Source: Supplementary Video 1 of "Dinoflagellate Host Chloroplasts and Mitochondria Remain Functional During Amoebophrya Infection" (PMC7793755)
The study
The authors infect cultures of the photosynthetic marine dinoflagellate Scrippsiella acuminata (strain ST147) with the intracellular parasite Amoebophrya sp. (strain A120), which grows inside the host, targets its nucleus and later releases small free-living infective cells called dinospores. They follow host physiology, pigments and gene expression over the infection cycle.

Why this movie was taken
It shows a live mixed culture containing both healthy and infected host cells, to document how the cells look and behave. It is a single-panel fluorescence view on a dark background. No stain is mentioned: red is the natural fluorescence of host chlorophyll a, green is the natural fluorescence of the parasite. Healthy cells are predominantly red and infected cells predominantly green. The infection stage of individual cells, time after infection, frame interval, magnification and scale are not given; many frames in the file are repeats.

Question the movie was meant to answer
How do healthy and infected host cells behave in the living culture, and do they differ?

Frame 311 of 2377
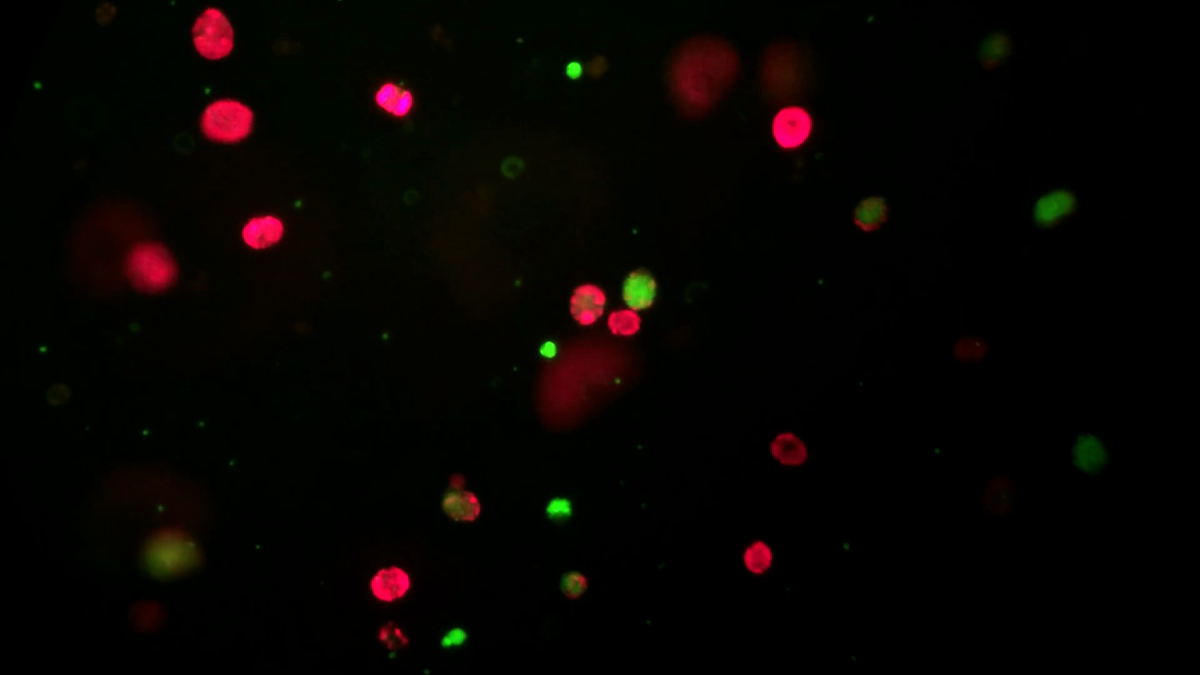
This is a host–parasite encounter caught at many stages at once, because host cells do not all become infected together. Scrippsiella is a photosynthetic dinoflagellate that swims with two flagella, one lying in a groove around its waist and one trailing. Its chloroplasts lie mostly around the cell periphery, and their chlorophyll a autofluorescence reports pigment still held in the cell. In Amoebophrya infections generally, a small flagellated dinospore enters a host, grows as a trophont while consuming it, and eventually leaves as a multinucleate swimming form that breaks up into new dinospores.

Here, many hosts are filled with strong chlorophyll signal and look uninfected, though a very early infection could be hidden. One shows chlorophyll as a rim around a dim centre, probably the nucleus or other unpigmented cytoplasm. Others carry parasite fluorescence mixed with chlorophyll patches, so the parasite is sharing the cell with remaining plastids; in a few, parasite signal dominates, suggesting advanced growth. Tiny points scattered between cells are probably free dinospores, while the small, intense compact bodies could be released parasite or remnants. Blurred cells lie at other depths, so their brightness is a poor guide to pigment content.

The movie will test whether infected hosts still swim like healthy ones; one frame cannot show that.

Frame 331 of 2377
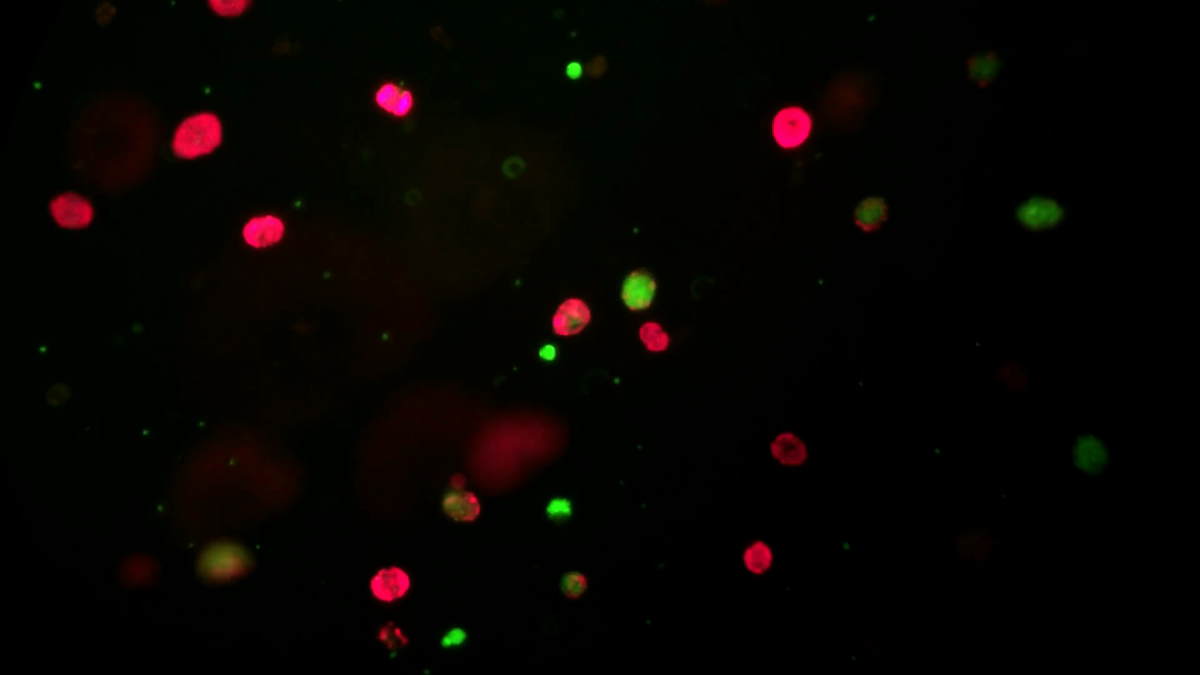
Infection has not abolished motility: infected hosts move alongside healthy ones. Several chlorophyll-rich cells travel in different directions, one rising or sinking into focus as it goes, so they are probably swimming by flagella rather than carried by one current. A host rich in both parasite and chlorophyll signal covers about a body length, and two parasite-dominated hosts shift and reorient. In the central cluster, a chlorophyll-rich cell with parasite signal between its plastids turns as it moves away. These hosts probably still have working flagella and energy to drive them despite the growing parasite.

Other cells of both kinds stay put, so stillness alone does not mark infection; they may be resting, stuck to the glass or dying. The longest paths belong to chlorophyll-rich cells, but too few are moving to call infected hosts slower.

The tiny points and compact bodies also stay put, which weakens my earlier reading of the points as free dinospores; they may be attached or inactive ones, or debris.

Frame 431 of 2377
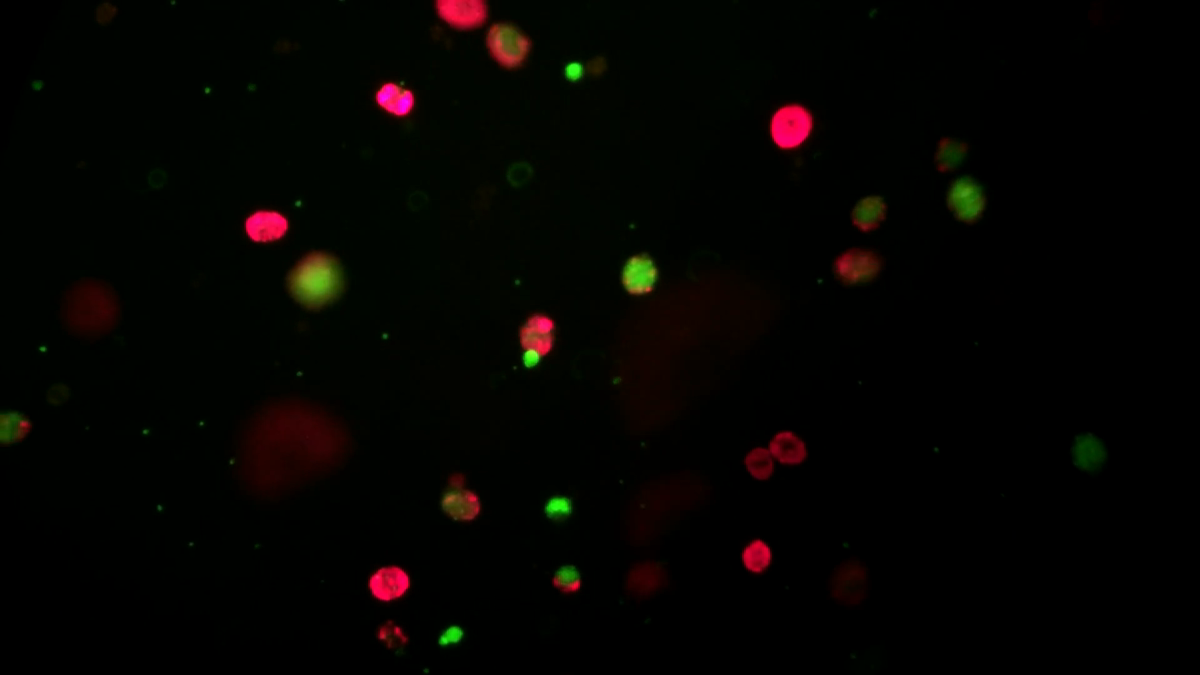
Infected hosts now make long swimming tracks of their own, so a well-grown parasite has not shut down the host's propulsion. One parasite-dominated host enters near the left edge, passes a stationary chlorophyll-rich cell and comes into focus several body lengths farther on. A host with mixed signal crosses near the right edge by about two body lengths between sampled moments, and another sharpens from deeper water as it moves upward. They head in different directions among stationary neighbours, which argues against drift; their flagella are probably still beating. My earlier hint that the longest paths belong to healthy cells no longer holds.

Healthy cells are just as varied: some cross and leave, others stay still, and one small host travels away from the central cluster and stops against a neighbour.

The patchily infected central host shifts and turns, and the compact parasite-fluorescent body beside it moves along with it and ends up touching it. That body is probably pushed or stuck to the host; nothing here shows entry or release.

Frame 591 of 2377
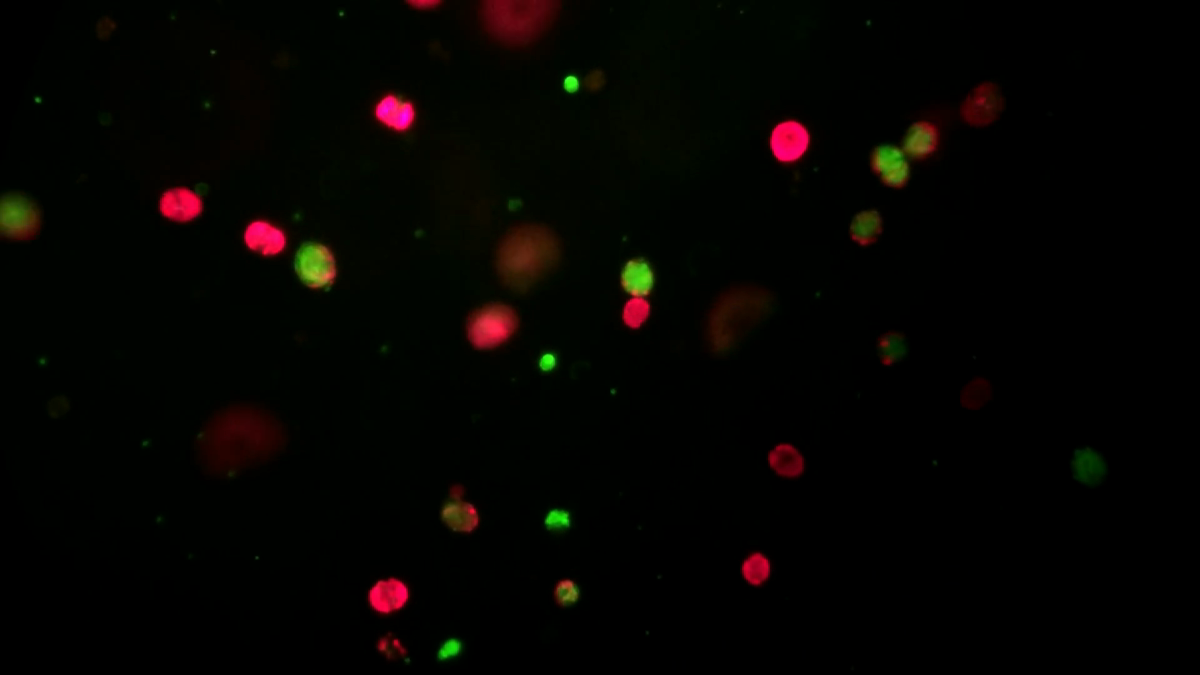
Infection is still compatible with sustained, directed swimming. One host with mixed parasite and chlorophyll signal starts beside the parasite-rich hosts on the right and crosses most of the field in an almost straight line at steady pace before leaving. A chlorophyll-rich cell at another depth covers ground at a roughly similar rate, while another follows a curved path. Such different paths make bulk flow unlikely; in this infected host, both flagella and their energy supply probably still work well.

Stillness is reversible: a small healthy-looking host resting beside a neighbour swims off and ends up against a parasite-dominated host, probably by chance. Conversely, the parasite-dominated arrival from the left stops beside a chlorophyll-rich cell and turns, revealing plastids confined to one edge, probably displaced or partly consumed by the trophont.

The patchy central host leaves the compact parasite-fluorescent body behind, so their contact was temporary, with no visible entry or release.

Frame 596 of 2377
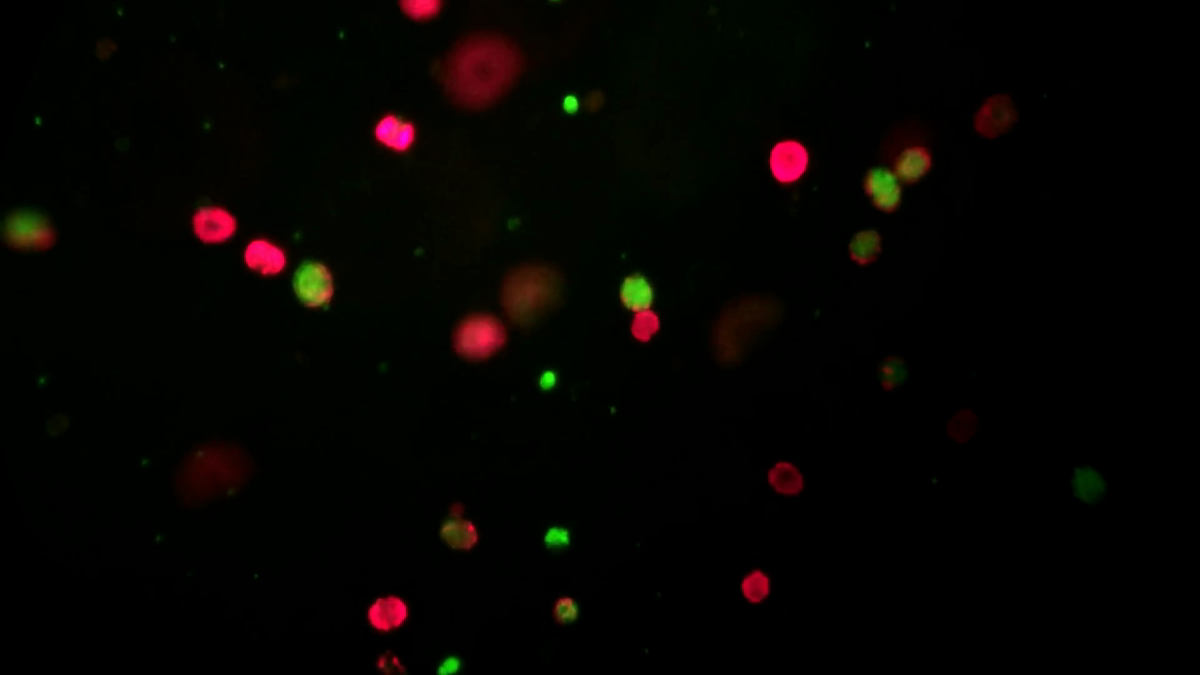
Healthy and infected hosts both keep moving over this short interval, but the clearest travel belongs to chlorophyll-rich cells. The whole field also shifts together, carrying even inert compact bodies with it, so only movement relative to those bodies counts as swimming.

By that measure, one healthy host advances nearly a body length toward its chlorophyll-rich neighbour and turns, exposing a dim centre within its pigment. That fits plastids surrounding an unpigmented region, probably the nucleus, and shows that orientation alone can make a healthy cell look filled or ring-like. A deeper chlorophyll-rich host moves in another direction, probably under flagellar power.

The small healthy host slides partly around the parasite-dominated cell it touches, so it is not firmly stuck. At the left edge, an infected host moves less far and turns, revealing chlorophyll concentrated on one side. The parasite-dominated host that stopped earlier remains at rest. This interval is too brief to call infected hosts slower.

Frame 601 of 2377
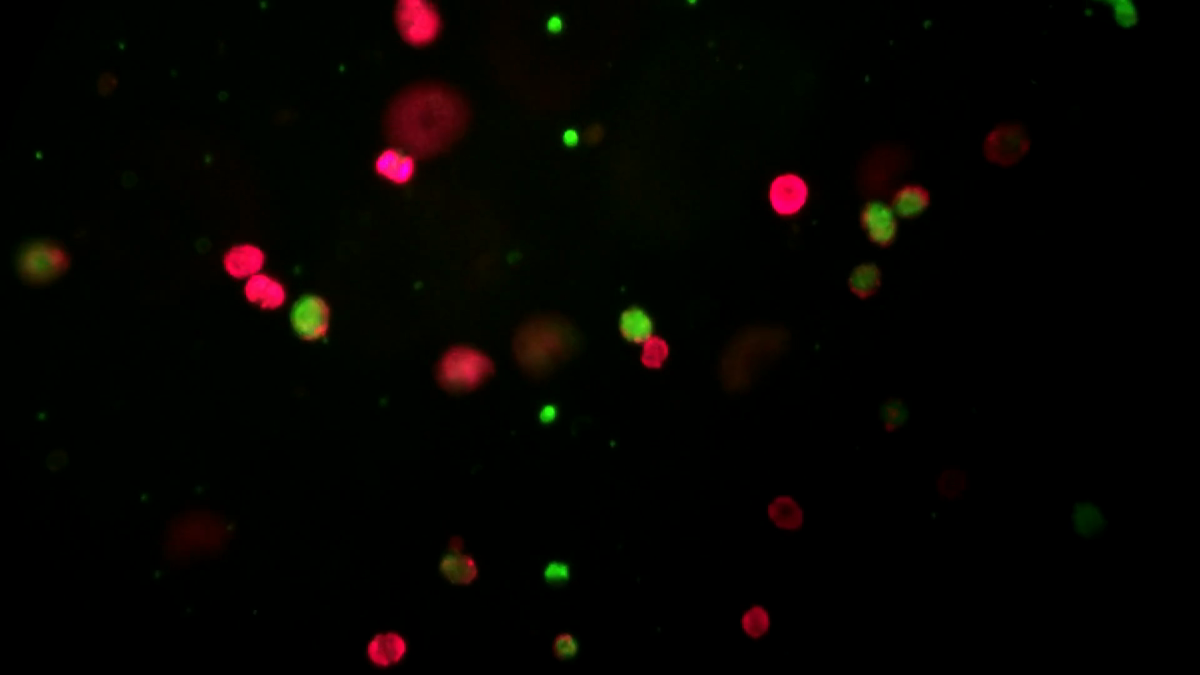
Healthy and infected hosts both go on moving, with the chlorophyll-rich cells again making the longest moves once the whole-field shift is subtracted. The healthy host that was approaching its neighbour now meets it and turns, and its dim centre disappears behind pigment. This supports the earlier idea that a ring is one view of peripheral plastids around an unpigmented centre, not plastid loss. Nothing suggests more than a chance contact. A deeper chlorophyll-rich host travels farther, in the opposite direction, so flagella rather than flow probably drive both.

Infected hosts are slower here but not inert. The one at the left edge moves inward by a fraction of a body length while turning, and a deeper host with mixed signal shifts modestly. Two of the parasite-rich hosts on the right mostly reorient in place, one bringing its remaining chlorophyll to a different edge. The small healthy host keeps sliding around its parasite-dominated neighbour.

The parasite-fluorescent bodies now at the top came into view with the field shift, so they are not evidence of new release.

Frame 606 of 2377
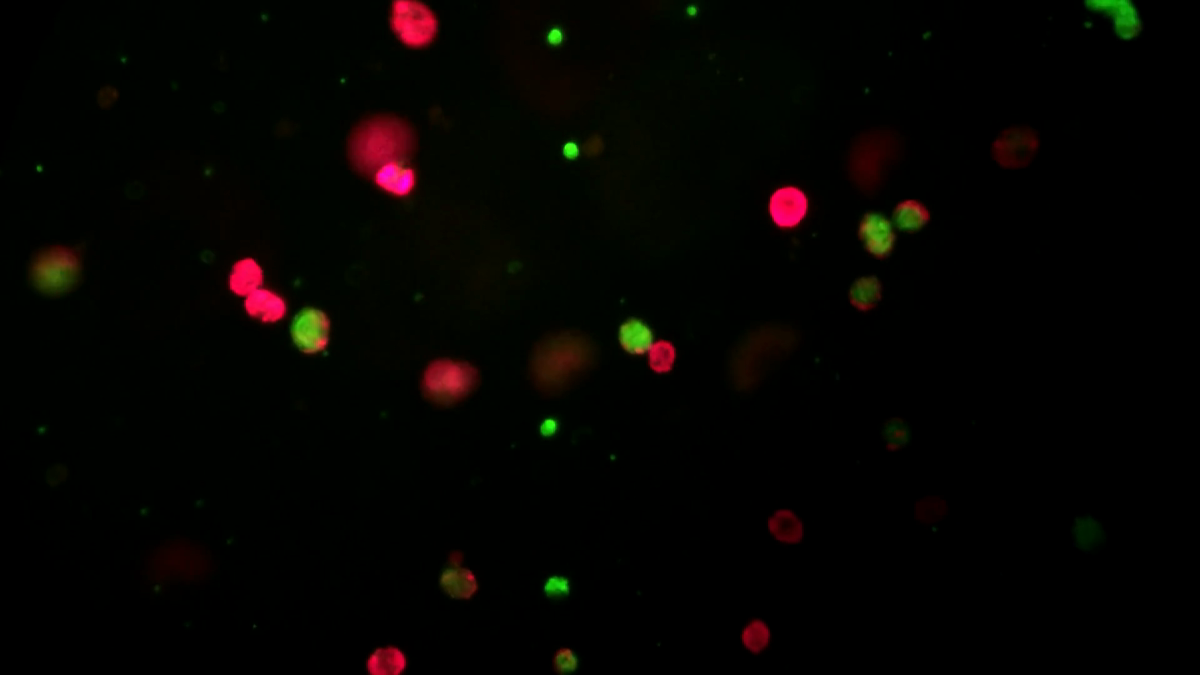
Swimming continues in both groups, and once the field shift is removed, the longest move again belongs to a chlorophyll-rich host. It passes the stationary healthy cell it overlaps, covering a little over a body length while coming into better focus. Because it lies at a different depth, the overlap is not contact, and its shrinking outline reflects focus rather than lost volume. Other deep chlorophyll-rich hosts travel shorter distances in different directions, which again favours flagella over flow.

The infected hosts are less mobile but still active: the left-edge host and two deeper mixed-signal hosts each move a fraction of a body length. The left-edge host also turns, carrying its chlorophyll from one side to another. This is probably whole-cell rotation, as the transverse flagellum produces in dinoflagellates, not plastid movement.

The two healthy hosts that met stay together while the newcomer turns, and the small healthy host keeps sliding around its parasite-dominated neighbour. No entry or release is visible. Healthy hosts lead over this interval, but earlier infected swimmers crossed the field, so a general slowing is unproven.

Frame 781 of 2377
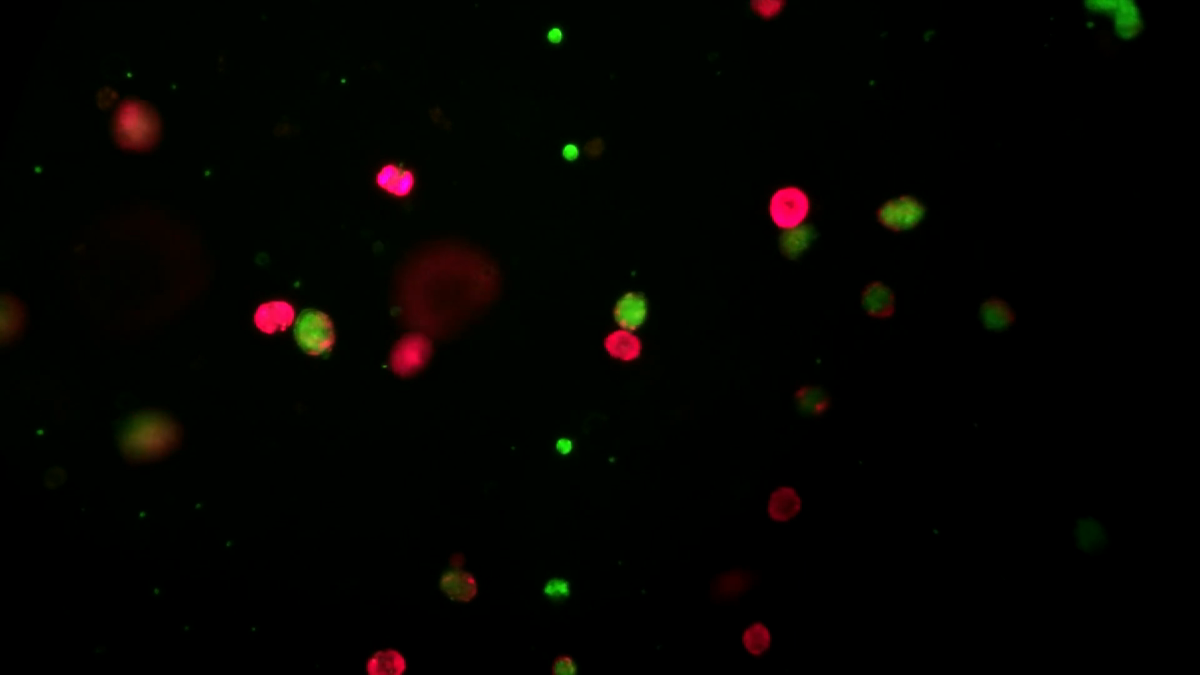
Advanced infection does not prevent sustained swimming or steering. The left-edge host, which carries parasite signal and residual chlorophyll, moves in over several body lengths, passes the healthy host and its parasite-dominated neighbour at another depth, then curves back toward the edge, still turning. Reversing course among stationary neighbours argues against flow and suggests that its flagella still work together. On the right, one parasite-rich host leaves its cluster, while a parasite-dominated host sharpens from another depth and stops beside the bright healthy cell. Healthy hosts range from stationary to crossing at nearly twice the infected hosts' best speed here.

Contacts prove temporary. The newcomer parts from its healthy neighbour early on, and the small healthy host leaves its parasite-dominated neighbour; another chlorophyll-rich host, probably a different cell, later takes its place, with no visible parasite transfer.

One tiny parasite-fluorescent point crosses more than three body lengths in about 24 frames, sharpening and blurring as it goes, past a deep host without stopping. It is probably a free dinospore swimming, so not every point is attached or inactive. A compact parasite-fluorescent body meanwhile creeps only about its own width, perhaps moved by local flow.

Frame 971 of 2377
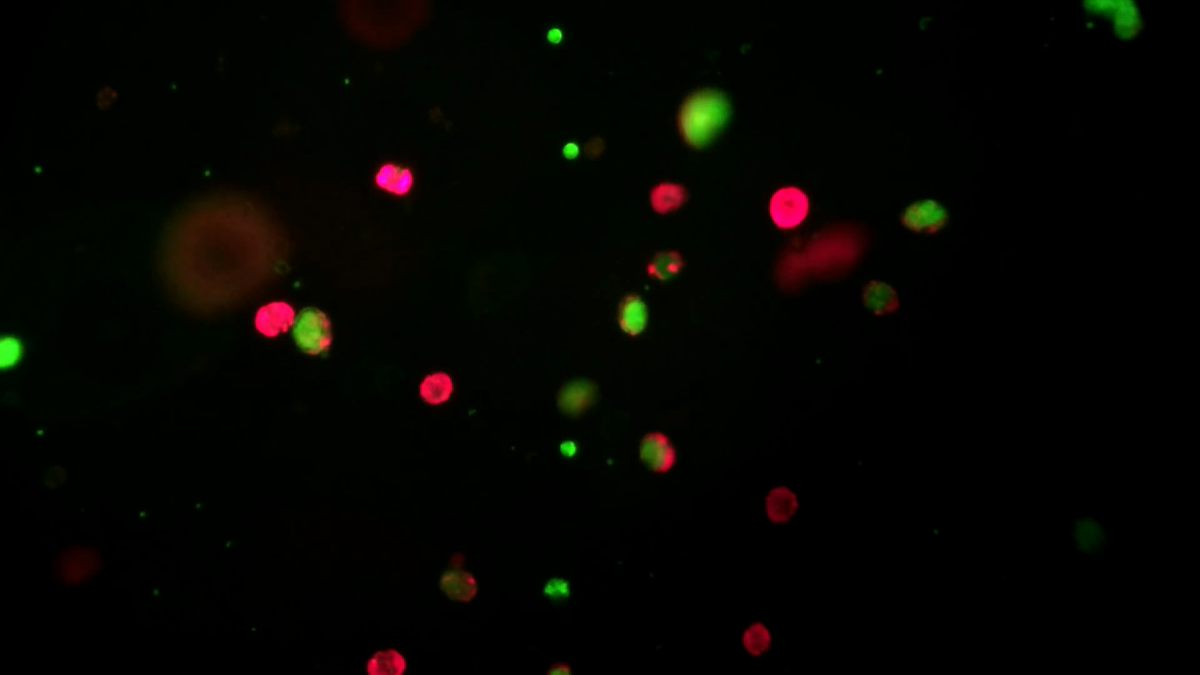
Infected hosts can nearly match the fastest healthy swimmers. Along the left edge, a host carrying parasite signal and chlorophyll runs more than three body lengths in about 24 frames before slowing, close to the pace of the quickest chlorophyll-rich hosts crossing the field. Its flagella are probably still beating at close to full power.

Another host with parasite signal and residual chlorophyll leaves the group on the right and follows a long U-shaped arc toward the field's centre. It is clearly slower than those sprinters, but keeps up with a chlorophyll-rich host crossing in a nearly straight line. Its curve past stationary neighbours argues against flow, so both flagella probably still steer. On arrival, its remaining chlorophyll lies mainly to one side, consistent with a trophont displacing or consuming plastids, though viewing angle contributes.

The parasite-dominated host that had stopped beside the bright healthy cell swims again, skirting the central parasite-dominated host. With a patchy infected host heading another way, it travels several body lengths, more slowly than the arc swimmer. Infected hosts therefore vary widely in speed, perhaps with parasite stage, which is unknown here.

The central host's chlorophyll-rich companion slides around it and separates, leaving no visible parasite transfer.

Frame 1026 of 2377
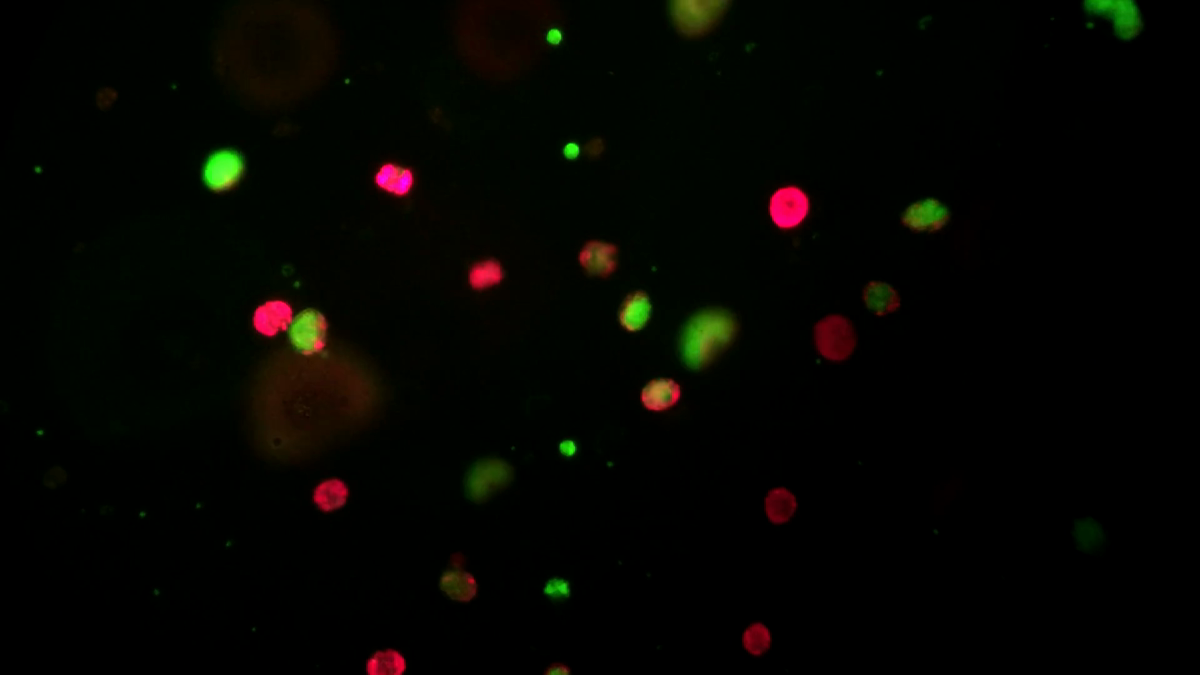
Even a host nearly filled with parasite signal can swim strongly: the longest clear path here belongs to a parasite-dominated cell that enters at the left edge and travels about seven body lengths at a fairly steady pace. With little chlorophyll visible, it probably powers its flagella by respiring reserves, though a released parasite form cannot be excluded. Its rounded, host-sized body favours a parasite still inside its host, because free Amoebophrya vermiforms are typically elongated. Another parasite-rich host at a different depth follows a bent path past the centre, while chlorophyll-rich hosts travel several body lengths in other directions.

The former arc swimmer now slows to a body length or two, so speed also varies within one infected cell. As it turns, its chlorophyll patch gives way to a rim around mixed signal, so I overread its one-sided pigment as plastid displacement or loss.

The patchy host brushes the central parasite-dominated cell and leaves, with no visible parasite transfer.

